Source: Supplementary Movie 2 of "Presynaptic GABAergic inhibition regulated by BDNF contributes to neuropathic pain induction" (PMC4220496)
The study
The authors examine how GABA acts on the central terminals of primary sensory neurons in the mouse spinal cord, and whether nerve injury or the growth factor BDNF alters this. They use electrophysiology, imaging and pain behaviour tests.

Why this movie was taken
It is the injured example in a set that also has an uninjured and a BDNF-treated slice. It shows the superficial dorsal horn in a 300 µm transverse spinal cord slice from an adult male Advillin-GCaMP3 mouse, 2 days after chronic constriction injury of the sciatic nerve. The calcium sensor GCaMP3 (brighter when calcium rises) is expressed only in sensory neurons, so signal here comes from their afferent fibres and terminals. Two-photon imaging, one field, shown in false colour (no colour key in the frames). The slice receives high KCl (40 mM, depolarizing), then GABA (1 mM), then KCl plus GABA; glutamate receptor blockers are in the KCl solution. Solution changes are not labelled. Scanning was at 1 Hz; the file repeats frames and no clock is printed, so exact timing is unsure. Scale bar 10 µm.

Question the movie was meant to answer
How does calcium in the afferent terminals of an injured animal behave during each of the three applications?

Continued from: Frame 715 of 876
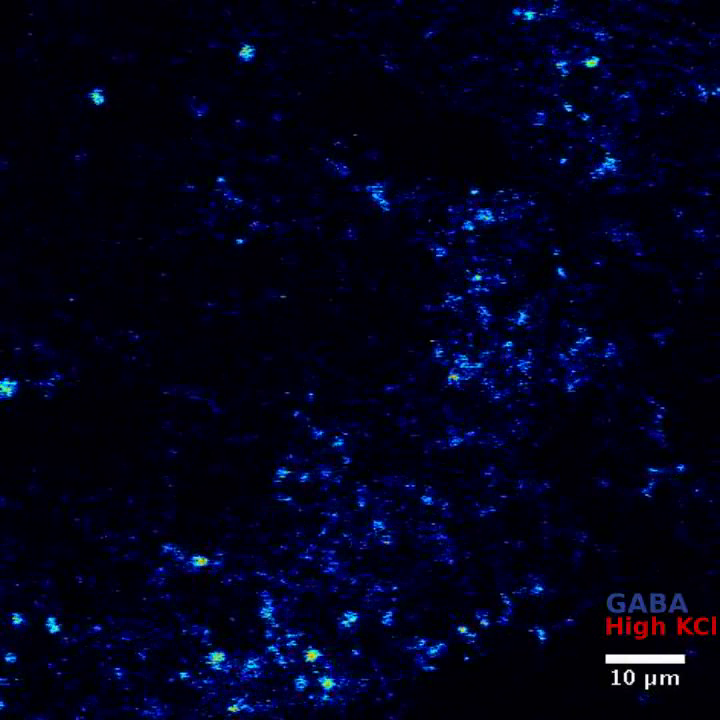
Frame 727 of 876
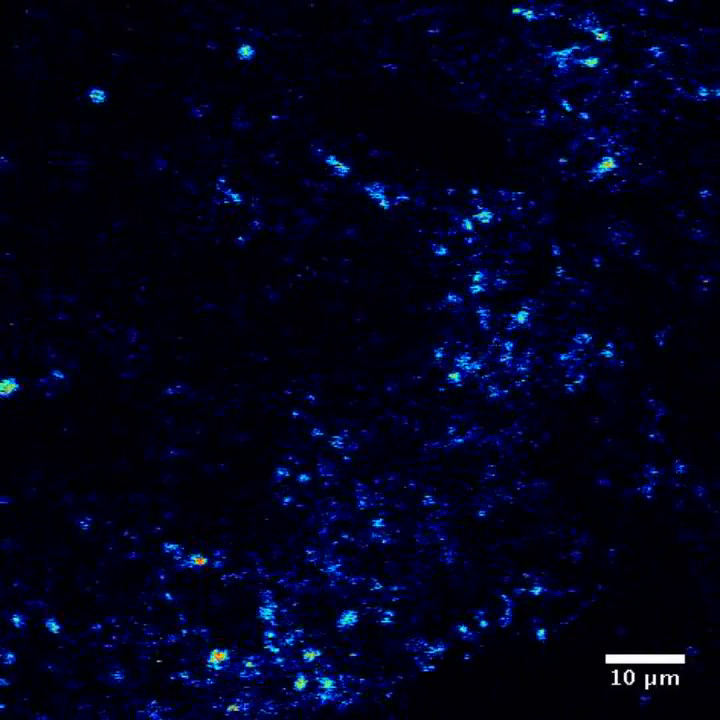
Calcium is now entering many afferent boutons even though GABA was given with the potassium. In the varicosities at the upper edge of the field, several boutons gain GCaMP3 signal. The clearest, at the lower end of that group, brightens steadily over the later scans. A short fibre segment beside the probable cell-body gap emerges from near background over the same scans and persists. In the lower cluster one bouton climbs to among the strongest signals in view, and the large bouton above the cluster brightens at the end. The middle cluster gains modestly, its outer-edge bouton most.

Sustained gains in separate places, with the mesh nearly unchanged, fit real entry better than flicker. GABA therefore does not fully prevent calcium-channel opening in these terminals. It may still restrain it through shunting or GABA-B receptors. The first KCl response was also patchy and kept growing after its caption went, as both captions have now, so only the coming peak can indicate whether inhibition is weakened.

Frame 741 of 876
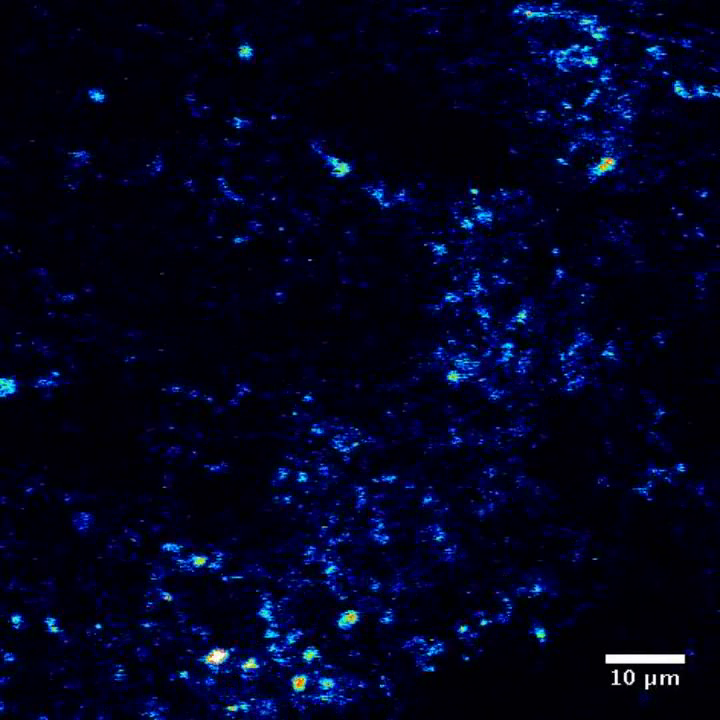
Calcium entry is growing and spreading across the arbor under KCl plus GABA, so GABA is not holding these terminals near rest. The brightest lower-cluster bouton gains little at first, then jumps late and stays at the top of the display range, where further rises may be hidden. A neighbour below it and a large bouton just above the cluster also gain. In the upper varicosities, the lower-end bouton keeps climbing while GCaMP3 fills in the thin strings between spots and a fibre at the edge of the field, which suggests that depolarization is now admitting calcium along axon branches. The segment beside the probable cell-body gap strengthens and holds.

The finer compartments have joined as well. Mesh spots begin a clear rise and the middle cluster climbs more slowly, as the mesh did under KCl alone, when it also lagged the large boutons. A bright bouton above the lower cluster falls back early, so a laser change is unlikely, though slight focus drift could contribute. GABA may still reduce entry without abolishing it. Weakened inhibition after injury is possible, but this needs comparison with the first KCl peak and the uninjured slice.

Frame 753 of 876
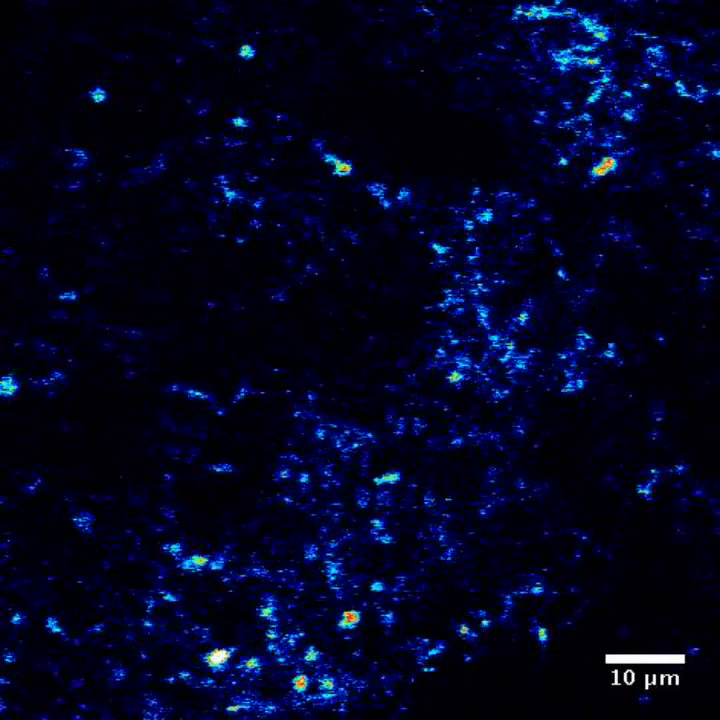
Calcium entry is still growing under KCl plus GABA in all parts of the arbor, and the mesh is now strongly engaged. An elongated bouton there starts modestly above its surroundings, gains GCaMP3 signal by small steps and is brightest at the end, while the fine spots around it keep rising. A small bouton below it, just above the lower cluster, emerges only in the last scans. Such delayed recruitment fits potassium still building up, or terminals with fewer calcium channels or stronger GABA restraint reaching threshold later. The mesh was late under KCl alone too, so GABA is not needed to explain its lag.

In the upper varicosities, the lower-end bouton brightens mainly in the second half, and the strings along the edge of the field fill in further, so entry along these axon branches is being sustained. The middle cluster climbs as well, including the bouton at its upper outer edge. The segment beside the probable cell-body gap also finishes higher. The large bouton above the lower cluster gains, and the brightest one stays near the display limit.

GABA is therefore not stopping the spread, though it may still be trimming the size of the rise.

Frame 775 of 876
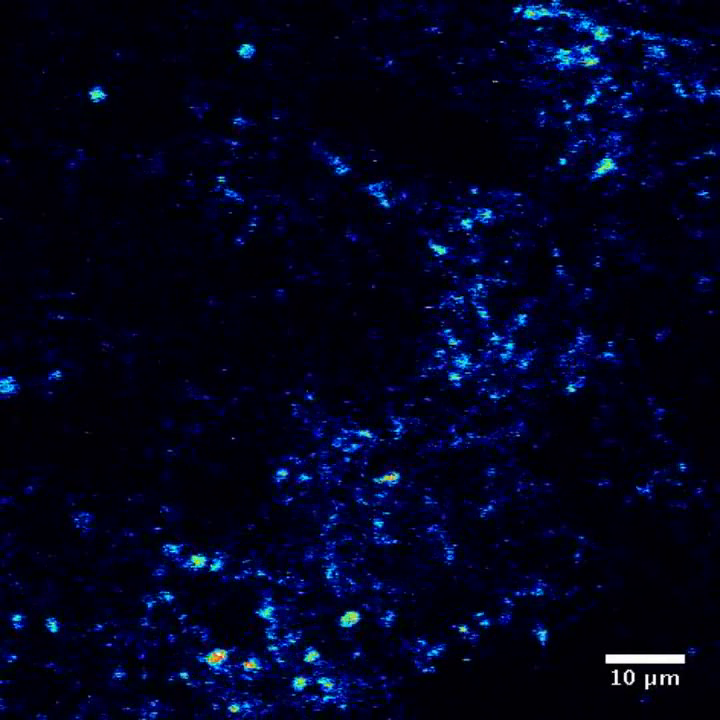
Calcium peaks across the arbor early in this interval, near frame 760, and clearance then takes over terminal by terminal. All the clusters, including the mesh, reach their highest mean GCaMP3 signal within a few scans of one another, at nearly the same lag after the KCl caption as under KCl alone. The segment beside the probable cell-body gap and a bouton at the bottom of the lower cluster lose signal first. The lower-end bouton of the upper varicosities and the large bouton above the lower cluster follow. The brightest bouton leaves the top of the display range only in the last scans, although clipping could have hidden an earlier fall. The small bouton that emerged last time above the lower cluster fades again, so its recruitment was brief.

Meanwhile the elongated mesh bouton climbs early and stays high, so bleaching or uniform focus loss is unlikely. A neighbour of the brightest bouton peaks early, then flickers downward. Potassium is probably washing out while calcium channels inactivate.

Averaged over the responding boutons, the peak is about nine-tenths of that after KCl alone on the display scale. GABA therefore left most of the transient intact; whether injury weakened its restraint needs the uninjured slice.

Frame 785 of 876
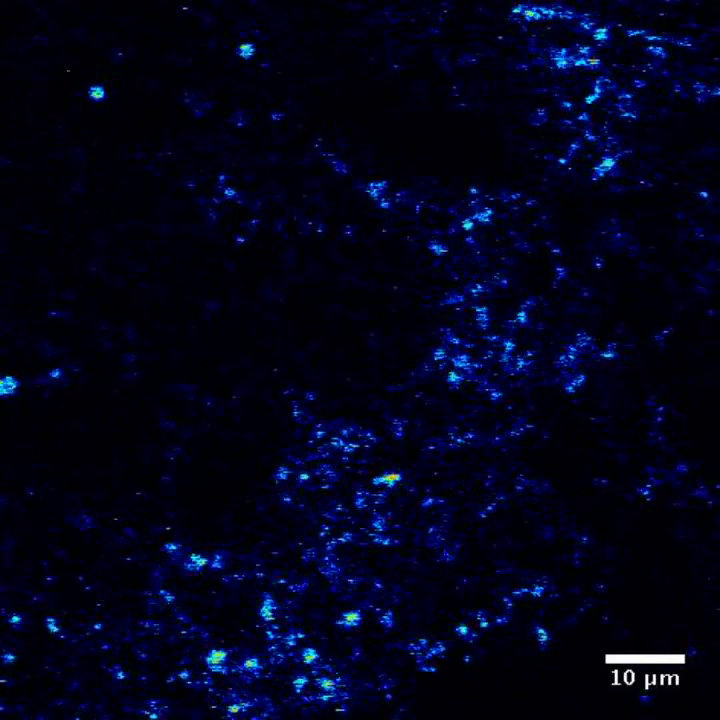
Clearance now dominates in nearly all the responders to KCl plus GABA, from the large boutons to the fine fibres of every cluster. A neighbour of the brightest lower-cluster bouton stays fairly bright at first, then loses much of its GCaMP3 signal in the second half. The brightest bouton also ends lower, though it rebounds once on the way. The large bouton above the cluster drops midway and levels off, while the lower-end bouton of the upper varicosities holds longer, then falls.

The elongated bouton in the mesh is the exception: it stays high throughout. It was recruited late, so its calcium channels may still be admitting calcium, or its pumps and mitochondria may be slower to clear it. Together with the steady isolated boutons, it argues against bleaching or a general focus loss, although slight drift could affect single boutons.

Potassium washout, with channel inactivation, probably explains the decline. GABA could also be hastening repolarization, but these frames cannot separate that.

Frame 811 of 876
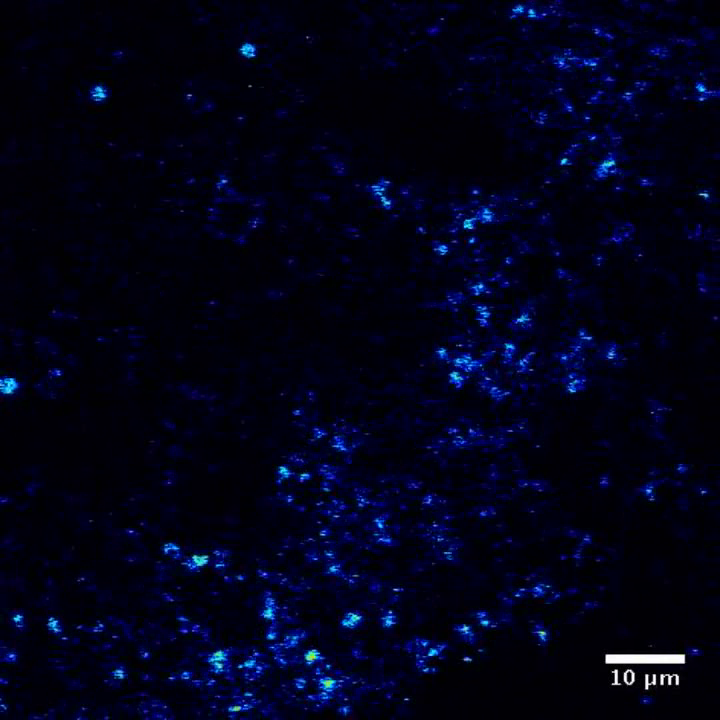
The last strong responder to KCl plus GABA has now let its calcium go, so the response is close to finished across the arbor. The elongated mesh bouton, which had stayed high while the others fell, loses GCaMP3 signal step by step through the first two thirds of the interval, then sinks into the mesh and does not recover. It rose late and fell late, which suggests a delayed transient of its own rather than failed clearance. A graded fall like this fits entry dwindling as potassium washes out while pumps, exchangers and sensor decay set the pace.

The upper varicosities and the strings along the edge of the field lose most of their remaining gain, leaving a few separate boutons, and the middle cluster gives up most of what it had left. The large bouton above the lower cluster eases early, then levels off. The isolated boutons hold roughly steady, and two lower-cluster boutons remain bright, so general focus loss or bleaching is unlikely, although slight drift could hide thin fibres.

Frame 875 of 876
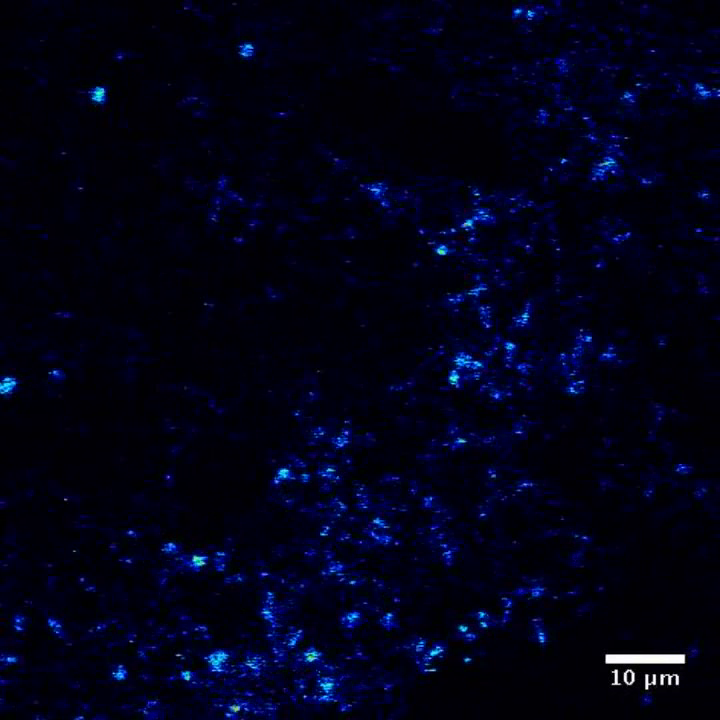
The afferent terminals are back near resting calcium, with only slow clearance left after KCl plus GABA. A few lower-cluster boutons, including the large one above the cluster, still lose a little GCaMP3 signal, and the upper varicosities thin further. The mesh, most of the middle cluster and the isolated boutons only flicker around a steady level. No rebound follows, and the recovery shows that the terminals can still restore low calcium, although slight drift may hide some fine fibres.

Across the movie, KCl raised calcium throughout the arbor in one slow wave, strongest in scattered boutons; GABA alone produced no clear shared rise; and KCl plus GABA produced a second wave at about the same lag and about nine-tenths of the height on the display scale. In the uninjured slice of the same set, the second wave was only about a fifth of the first. GABA therefore restrained depolarization-driven calcium entry far less here than there, as expected if its restraint is weakened after injury, although slight inhibition remains possible and each condition is one field.

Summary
Sensory neuron terminals in the dorsal horn convert depolarization into transmitter release by admitting calcium through voltage-gated channels. GABA normally restrains this by shunting the membrane and suppressing those channels [PMC7158864, PMC7795800]. Elapsed time is uncertain, so times are file frames; captions in the movie mark the applications.

At frame 1 most terminals had low GCaMP3 signal. High KCl (caption 61–119) raised calcium slowly from about frame 75, first in scattered boutons and then throughout the arbor, with a shared peak near frame 160. Half the gain was gone by about frame 181, and the arbor was near rest by frame 315. GABA (caption 363–405) produced no clear shared rise through frame 645. A second GABA caption (633–721) was joined by KCl at 663. Calcium rose clearly by frame 715, peaked near 760 and was near rest by frame 875. Probably calcium channels admitted the calcium, while pumps, exchangers and mitochondria cleared it.

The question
The movie answers this for its one field. KCl alone raised calcium in all clusters. GABA alone raised it by no more than about 2% of the KCl rise, within ordinary fluctuation. KCl plus GABA raised it again in largely the same boutons, peaking at the same lag after the caption (about 98 against 100 frames) and at about 0.88 of the first height on the display scale. In the uninjured slice the second peak was only about 0.2 of the first, and in the BDNF-treated slice about 0.65. Calcium entry therefore persisted under GABA after injury, as expected if GABA's restraint is weakened. The limits are one field per condition, a false-colour scale that compresses and clips the brightest boutons, and no repeat of KCl without GABA, so rundown is not separated from inhibition.

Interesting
The terminals keep a fixed recruitment order. Boutons that rise early under KCl also rise early under KCl plus GABA (rank correlation about 0.7 in 95 boutons), with the lower cluster early and the mesh late. This could reflect how potassium reaches each place or stable differences in calcium channels. Confidence in the order is high, in the cause low; a perfused dye and local potassium puffs would separate them.

GABA alone may do less after injury. In the uninjured slice a small shared rise, about 7% of its KCl rise, followed the GABA caption; here no comparable rise appeared. GABA's own depolarization could have become weaker or less able to open calcium channels. Confidence is low; repeats and a GABA-A blocker would test it.

High KCl may swell or move the tissue. Isolated boutons shift by about 0.4–0.5 µm during both KCl applications, stay displaced after calcium has fallen, and partly return. Astrocytes are known to swell in raised potassium [PMC9352931]. The isolated boutons keep their brightness meanwhile, so focus change can explain single boutons but not the shared rise. Confidence is moderate; z-stacks with a calcium-insensitive label would test it.

Some boutons stay bright but barely respond. They could hold more sensor, more resting calcium or fewer calcium channels. Confidence is low; ionomycin calibration and a ratiometric sensor would separate these.

